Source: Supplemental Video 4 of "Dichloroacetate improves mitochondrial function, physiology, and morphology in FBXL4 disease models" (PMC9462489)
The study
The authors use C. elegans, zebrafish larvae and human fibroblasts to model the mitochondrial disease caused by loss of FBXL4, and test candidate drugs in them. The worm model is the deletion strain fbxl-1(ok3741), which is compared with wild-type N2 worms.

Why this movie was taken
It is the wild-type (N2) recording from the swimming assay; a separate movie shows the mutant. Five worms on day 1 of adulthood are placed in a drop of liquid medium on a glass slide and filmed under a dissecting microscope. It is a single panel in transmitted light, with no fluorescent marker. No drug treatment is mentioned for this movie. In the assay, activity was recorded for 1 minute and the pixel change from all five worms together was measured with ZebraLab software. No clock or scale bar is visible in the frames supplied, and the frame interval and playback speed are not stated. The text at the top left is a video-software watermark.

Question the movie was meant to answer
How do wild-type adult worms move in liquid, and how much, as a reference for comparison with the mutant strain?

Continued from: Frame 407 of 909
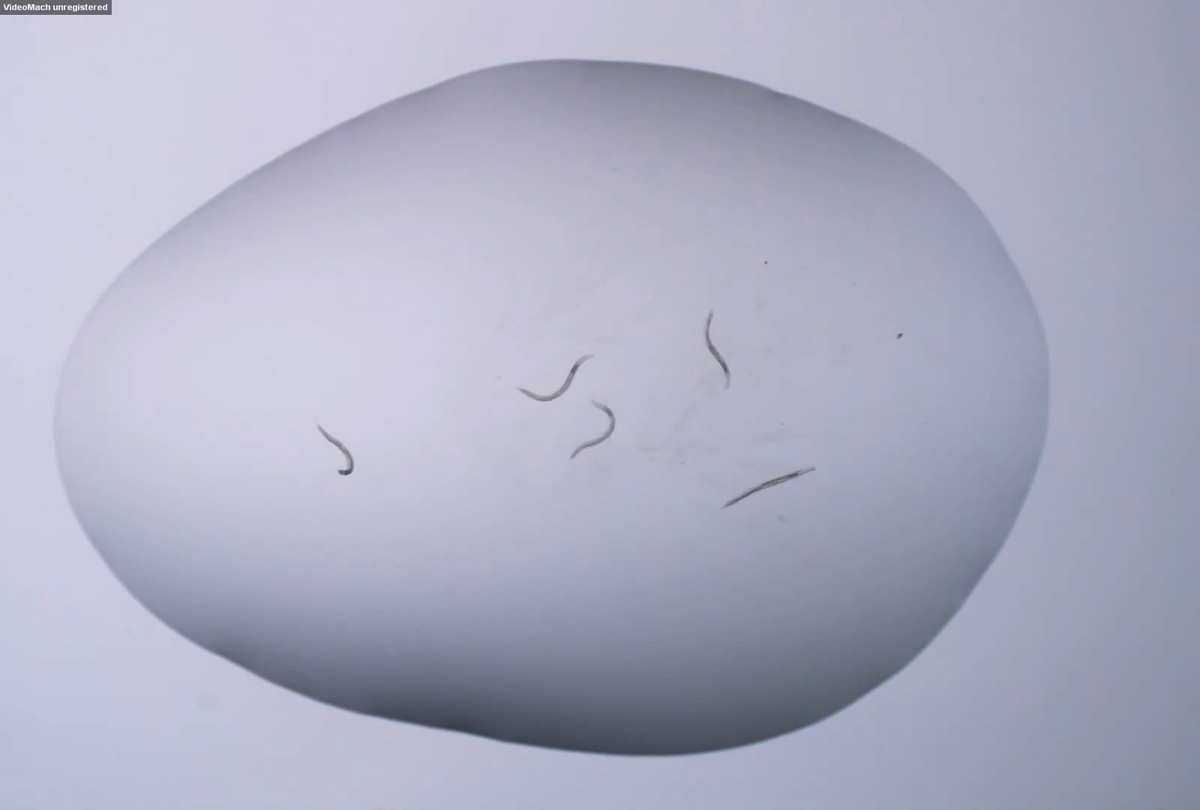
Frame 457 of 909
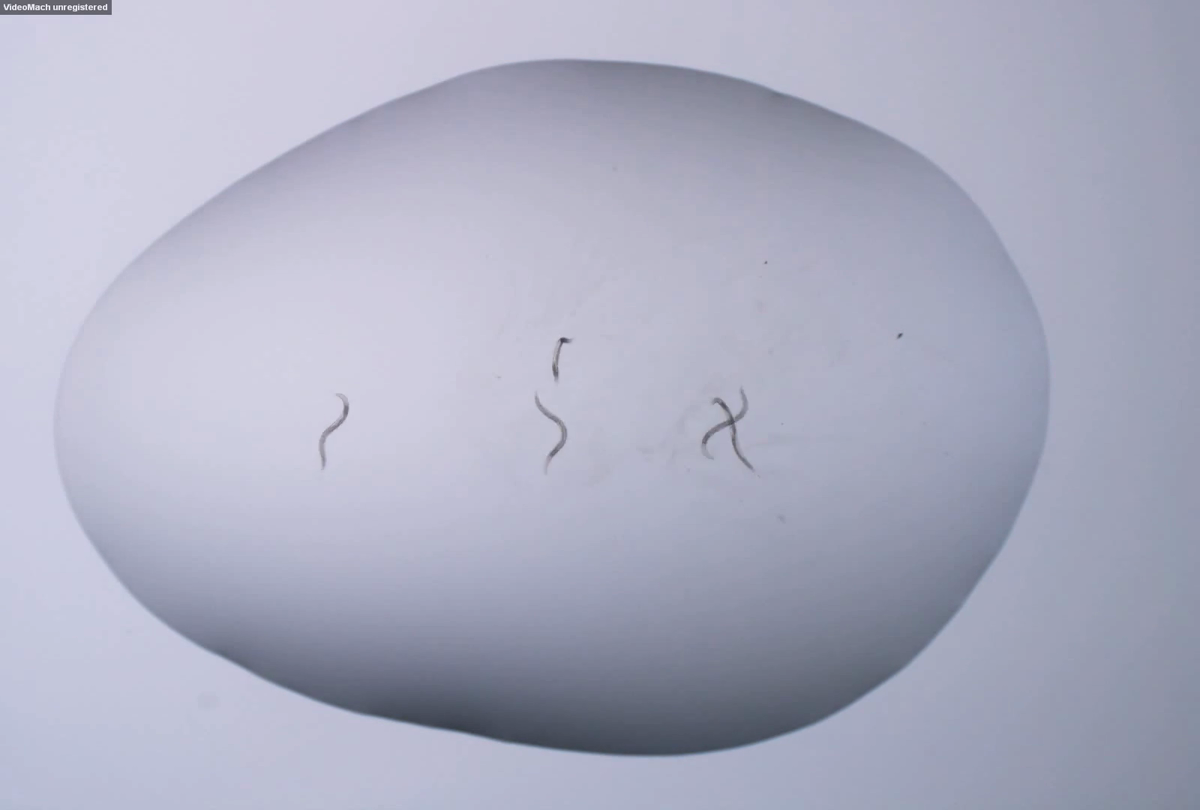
The swimmers keep thrashing even while their bodies cross, so an encounter neither stops nor visibly weakens the body-wall rhythm. The second worm from the left and the lower middle worm form an X, bend into new curves while still crossed, slide until they meet only at their ends, then separate. Each outline runs unbroken through the crossing, so they probably pass at different depths, perhaps with light contact. I cannot be sure which animal emerges on which side. The upper one ends short with a dark, hooked tip, again consistent with a partial roll.

The lowest worm goes from straight through an S into a deep U, then reopens with its axis much steeper, another turn-like reorientation. It meets the upper right worm, which has travelled about half a body length toward it, and these two now cross as well. The leftmost worm curls one end into a tight loop, straightens to nearly full length and re-forms an S within the interval. No worm shows fatigue.

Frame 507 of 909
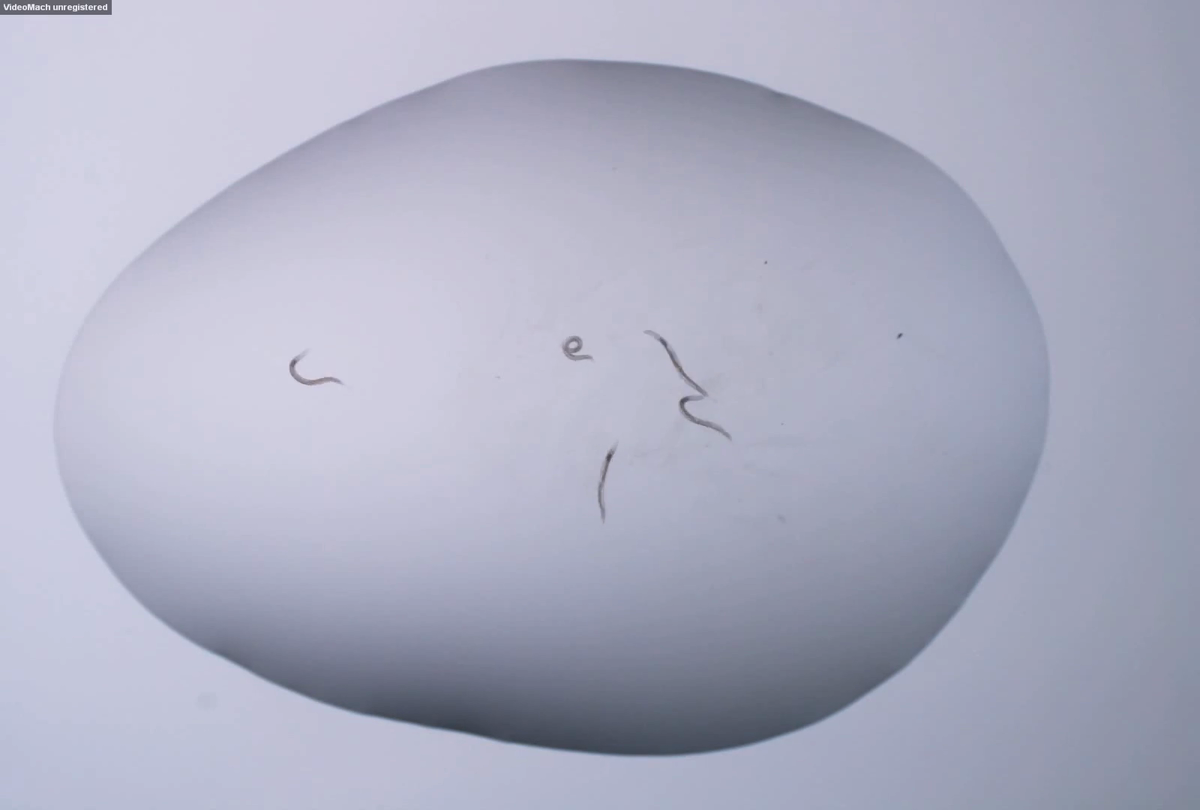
The thrashing circuit keeps bending and steering the worms, and the lower middle animal changes heading twice in different ways. Its axis first swings from steep to shallow without a loop, and it then looks straight for about a beat with a dark end, probably edge-on. Next it deepens one hook until that end closes into a ring, and within a few frames it reopens lying steep again, about 0.8 of a body length from where it started. The second change is omega-like, so a brief surge of one-sided contraction probably drove it; the first may reflect unequal strokes or a roll.

The crossed right-hand pair stay together longer than the previous crossing pair. One coils into a ring and reopens, and both re-bend on every half-beat until only their ends meet, so prolonged contact or overlap has not suppressed the rhythm.

The leftmost worm reverses its hook about every four frames, so views one beat apart look alike without any bend being held. The upper middle worm alternates its curve before coiling tightly. None looks fatigued.

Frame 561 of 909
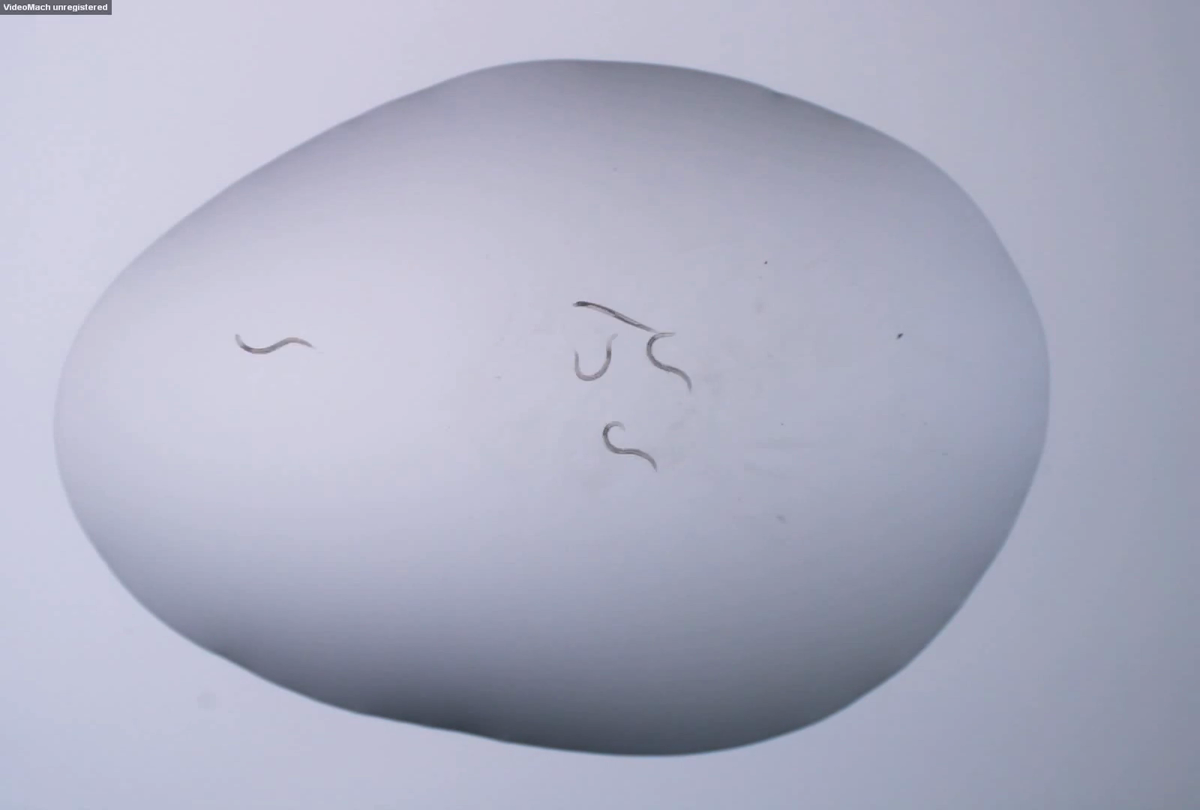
The body-wall motor circuit keeps alternating dorsal and ventral contraction, most clearly in the lower middle worm. Its midbody bows to one side, then the other, passes through an S, nearly closes an end into a loop, and goes on reversing. Each reversal is deep, so muscle on both sides is still contracting strongly. The upper middle worm's tight coil opens within a few frames into a hooked arch and then a straighter body, so the coil was a brief contraction rather than a cramp.

The leftmost worm stays straight for about two beats, slightly shortened at times with a dark tip, and that end then reappears as a hook and curls into a loop. This again supports a roll bringing hidden curvature back into view.

The crossed right-hand pair drift apart but keep meeting end to end, and the upper middle worm swims into them, so that at times all three outlines touch or overlap near their ends. All three go on re-bending. The pair move most of a body length and the other three less, drawing four animals into a loose cluster. Chance encounters could explain this; attraction cannot be inferred. No worm visibly tires.

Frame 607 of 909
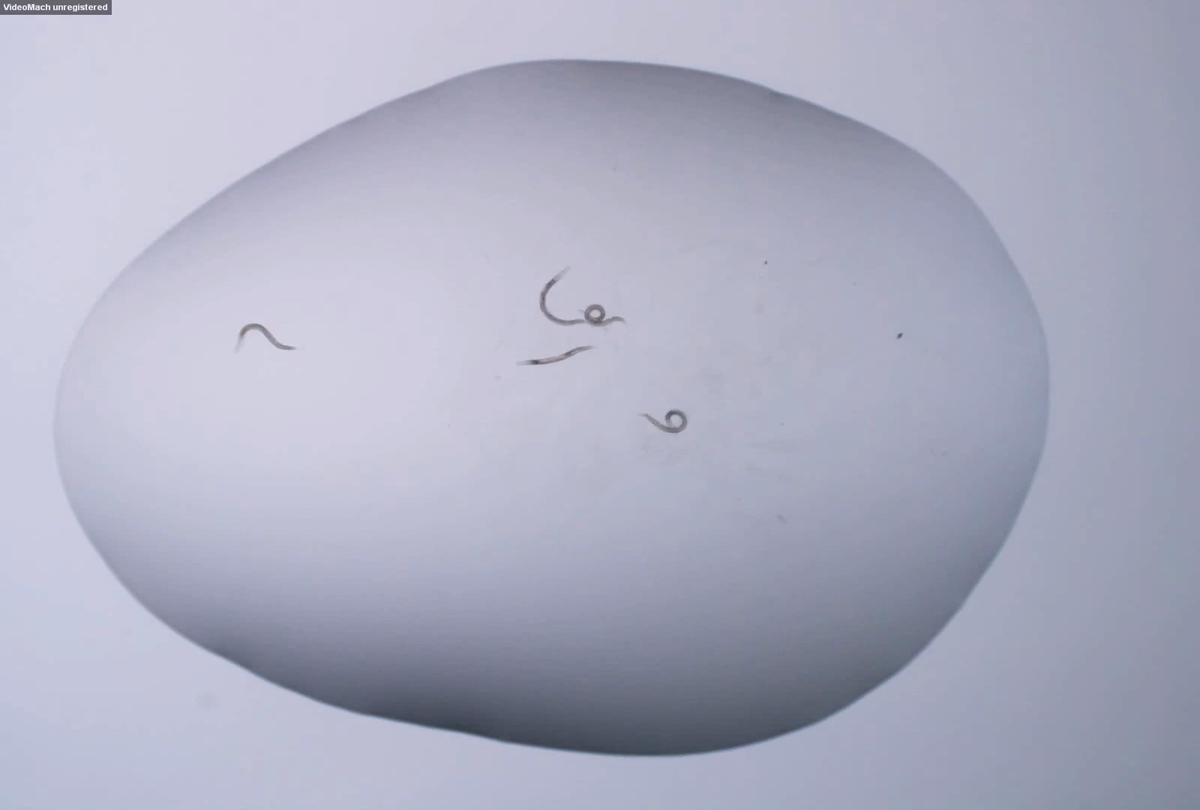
The thrashing circuit keeps running through a further three-worm encounter. The upper middle, central and right-hand worms meet end to end in a chain, yet all three keep re-bending, and the central one drops out nearly straight. Contact or overlap at different depths has therefore not stopped the rhythm. The right-hand worm curves one way and the other on successive half-beats before closing into a ring, so its muscles can still contract strongly on either side. The central worm flips from U to arch early on and briefly coils.

The leftmost worm coils tightly, shrinking to a dark knot, reopens as a tilted S, and ends as an arch lying much as before. A coil need not cause a lasting turn, although an about-face could be missed while the two ends overlap.

The lowest worm looks like a short rod with a dark tip, then that end opens into a hook and curls into a loop, again fitting a partial roll. It and the upper worms each shift roughly half to three-quarters of a body length. None appears fatigued.

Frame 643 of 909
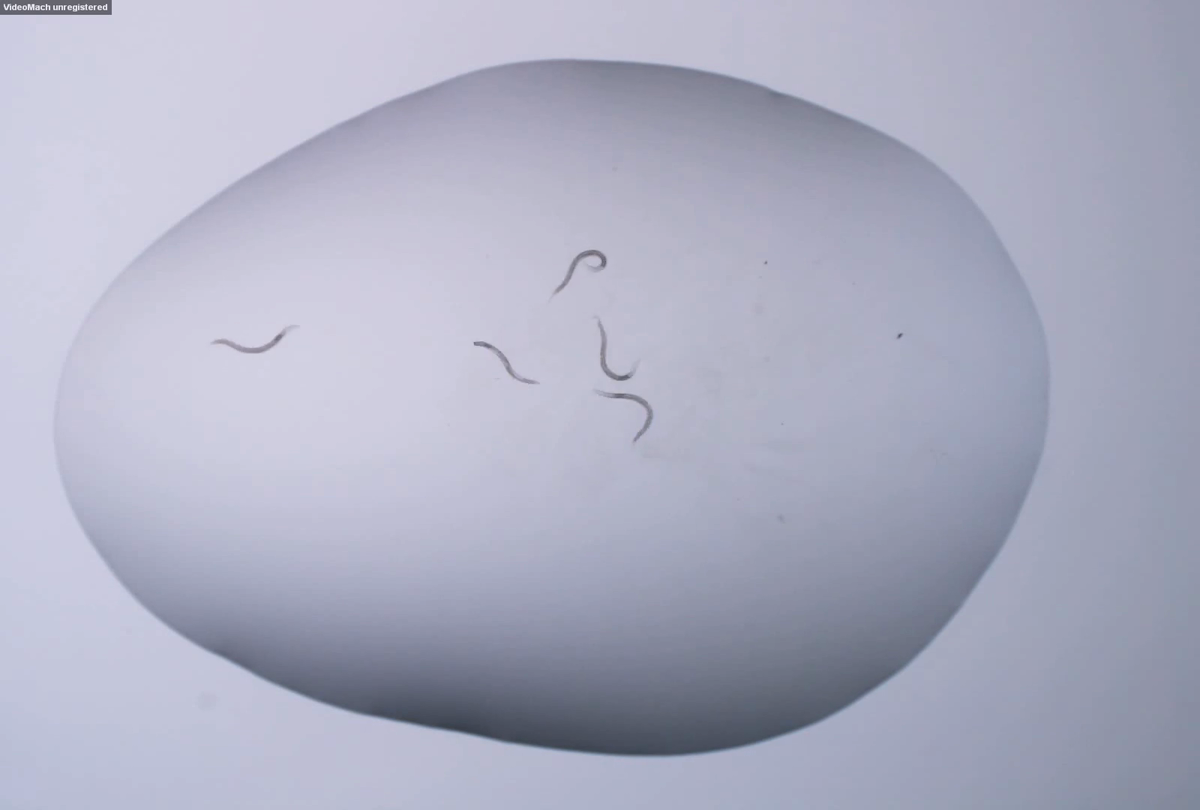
The swimming circuit pulls the worms out of their three-worm encounter with full-strength bends, so contact or overlap has left no visible impairment. The right-hand worm opens from its ring through an arch into an S, showing prompt release. The upper worm, while still beside it, now closes one end into a ring and reopens, and over the next few beats its steep axis swings to nearly horizontal. That resembles an omega turn, probably a brief surge of contraction on one side. The right-hand worm soon meets the lowest worm end to end, and both keep reversing their bends, again undisturbed.

The leftmost worm coils, straightens into a steep S, then coils into a ring and reopens nearly horizontal. Two coils with a release between them fit repeated, brief one-sided contraction rather than cramp.

The central worm alternates arch and cup on every half-beat while its axis tilts over without closing a loop, so slightly unequal strokes, or a roll, may be steering it gently. It moves a little over half a body length and the lowest worm about half. None visibly tires.

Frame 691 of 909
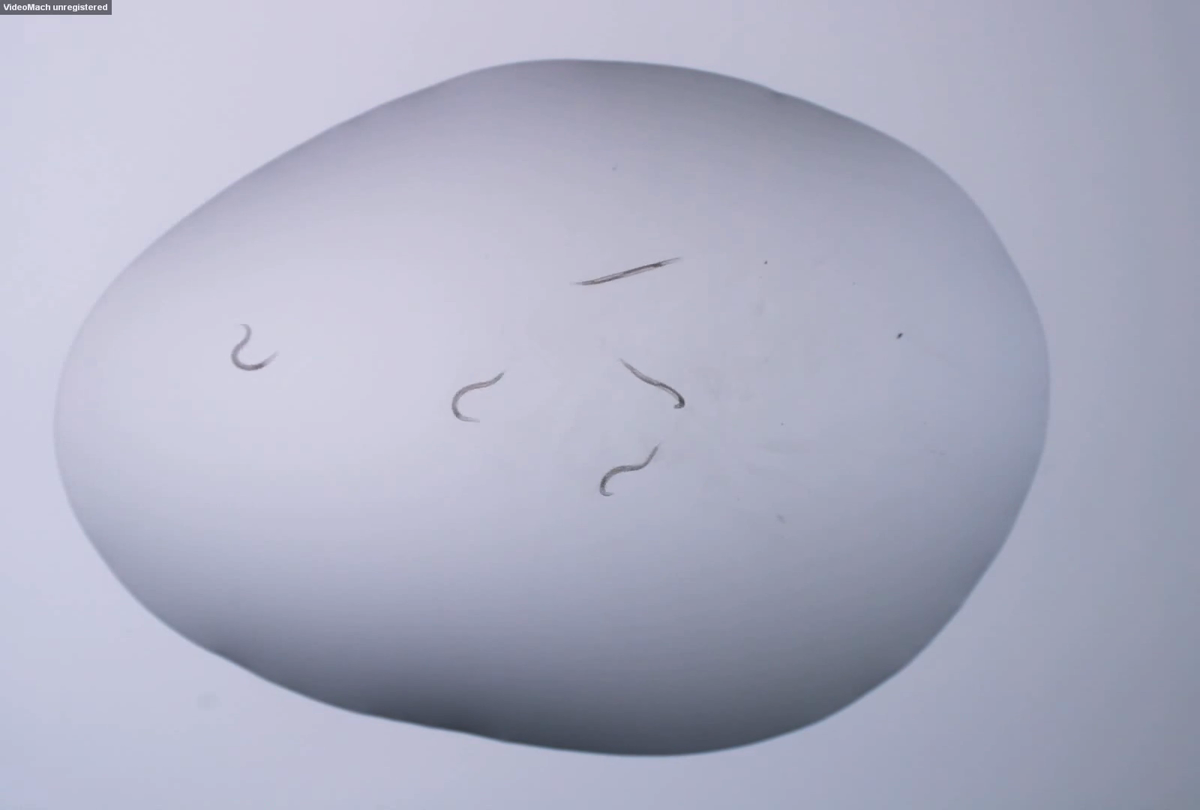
The swimming circuit separates the two touching worms and turns two animals at nearly the same time. The lowest worm tightens from a hook into a closed coil, reopens, bends strongly the opposite way and ends as an S, with its axis swung well away from its earlier heading and its body over half a length farther on. The central worm curls one end into a loop only a few frames later and also reopens on a crossing axis, which steepens as it beats on. Both probably reflect a brief excess of contraction on one side, quickly followed by normal alternation.

The lowest worm's neighbour moves about half a body length and looks nearly straight for about two beats with a flickering dark end, suggesting a roll. The upper worm does the same: it alternates between a full-length line and a shortened body with a dark, hooked tip, so its beat has probably turned edge-on. Its straight pose at the end is one phase of that hidden beat, not fatigue.

The leftmost worm nearly closes into a ring, arches the opposite way, then reverses again, so dorsal and ventral muscle both still contract deeply.

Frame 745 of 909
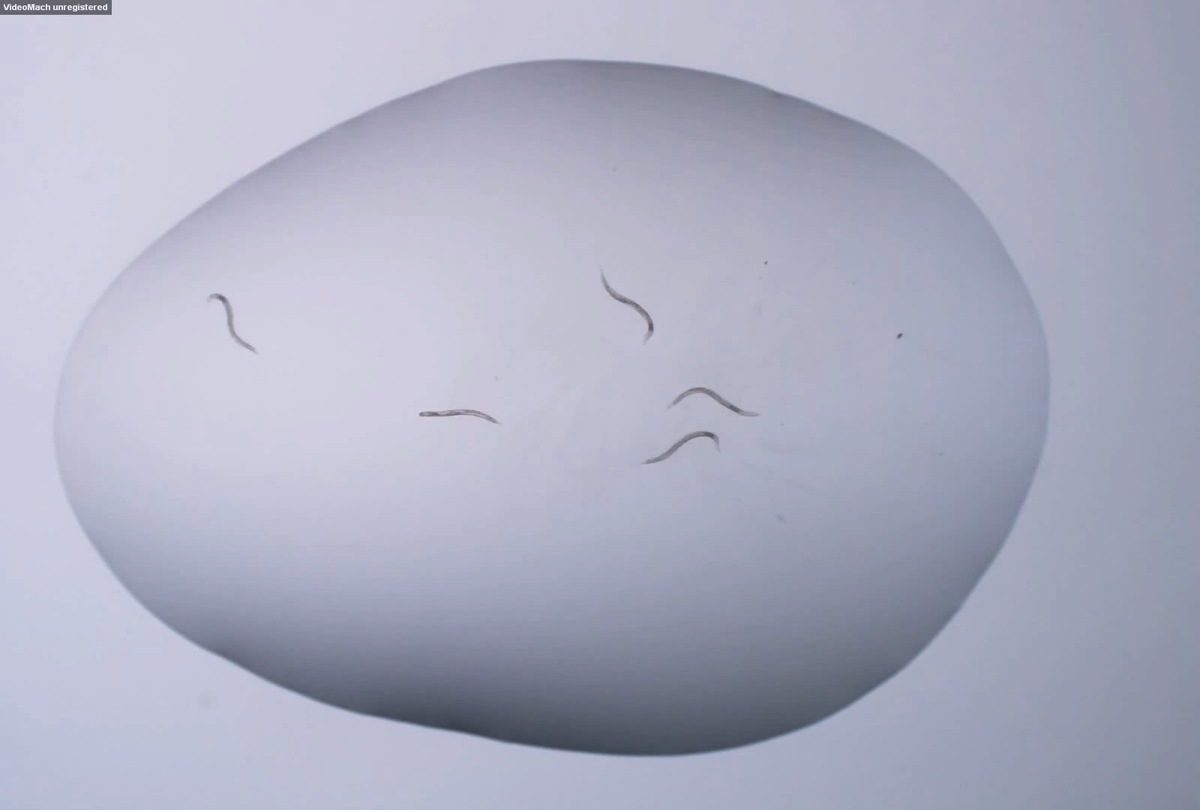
The body-wall motor circuit now gives a full omega-like turn in the upper worm. It goes from straight to alternating bows, closes into a ring, then about a beat later lies as a shallow S steeply across its former axis and keeps beating. One side's muscle probably contracted unusually strongly and then released. The leftmost worm coils twice and reopens steeply at about the same time, and the lowest worm also closes a brief loop; with the animals apart, this overlap is probably coincidence.

The right-hand worm swings its axis from oblique to nearly horizontal without a loop, alternating cups and arches on the way, so biased strokes or a roll can also steer. The lowest worm resumes deep cups and arches after its loop as it moves about 0.6 of a body length, keeping beside this neighbour, which moves as far. They end near-parallel, but their preceding curves often differ, giving little evidence of synchrony.

The central worm reverses its C, then becomes a short rod with a dark end for about two beats, at one point looking like a coil seen from its edge, and lengthens again, fitting a roll. Late in the movie, deep bending continues in most animals without visible fatigue.

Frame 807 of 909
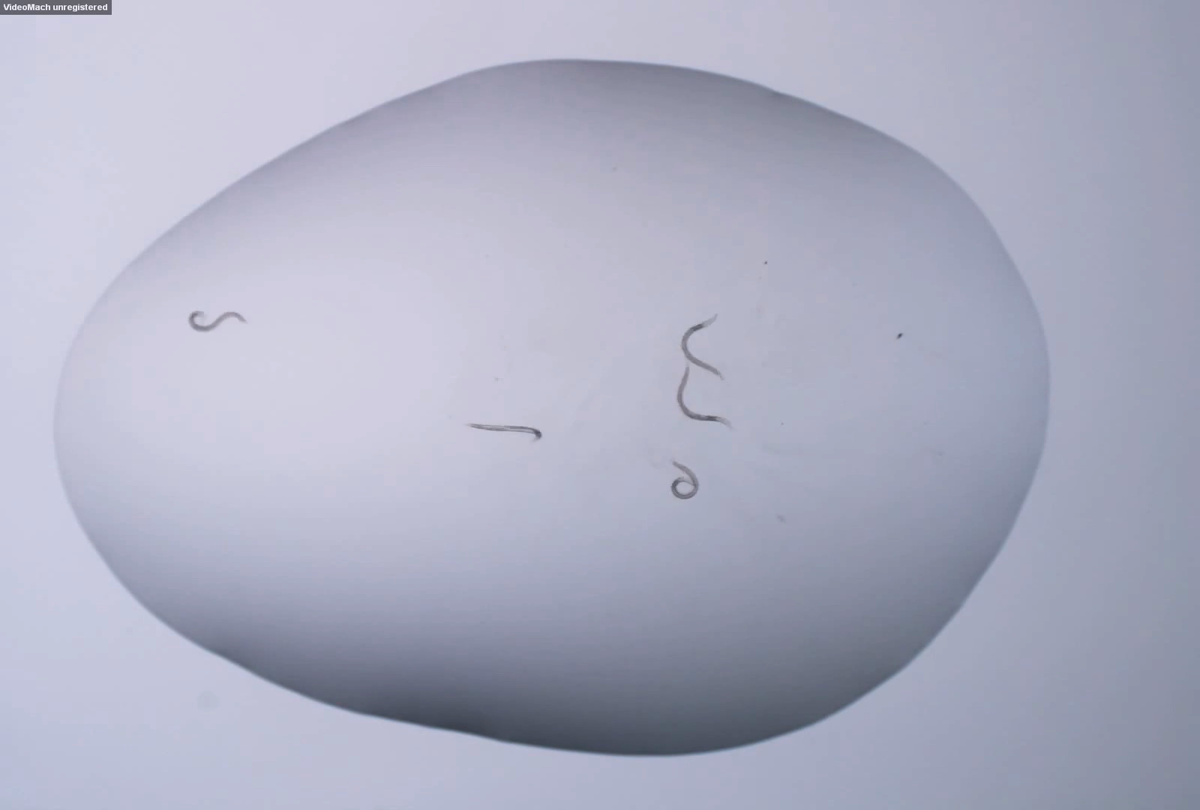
The body-wall circuit gives the right-hand worm another omega-like turn. Its arch closes into a ring for about a beat, reopens as a C and then becomes a bow nearly at right angles to its former axis, consistent with a brief surge of contraction on one side. It then moves about half a body length toward the upper worm, which travels more than a full body length down to meet it. The two cross and slide past each other until they lie end to end, having swapped places.

While they touch, their curves match in some views and differ in others only two frames away, and later they share an S and then a C opening the same way. This hints at the contact-driven synchrony known from other work, but two animals with similar beat rates would also match now and then by chance.

The lowest worm coils, reopens steeply as a J across its former axis, then coils again, so its release between strong contractions remains intact. The central worm alternates its curves and loops once while travelling about half a body length, then looks straight with a dark hook, suggesting a partial roll. The leftmost reverses repeatedly near its starting place. None visibly tires.

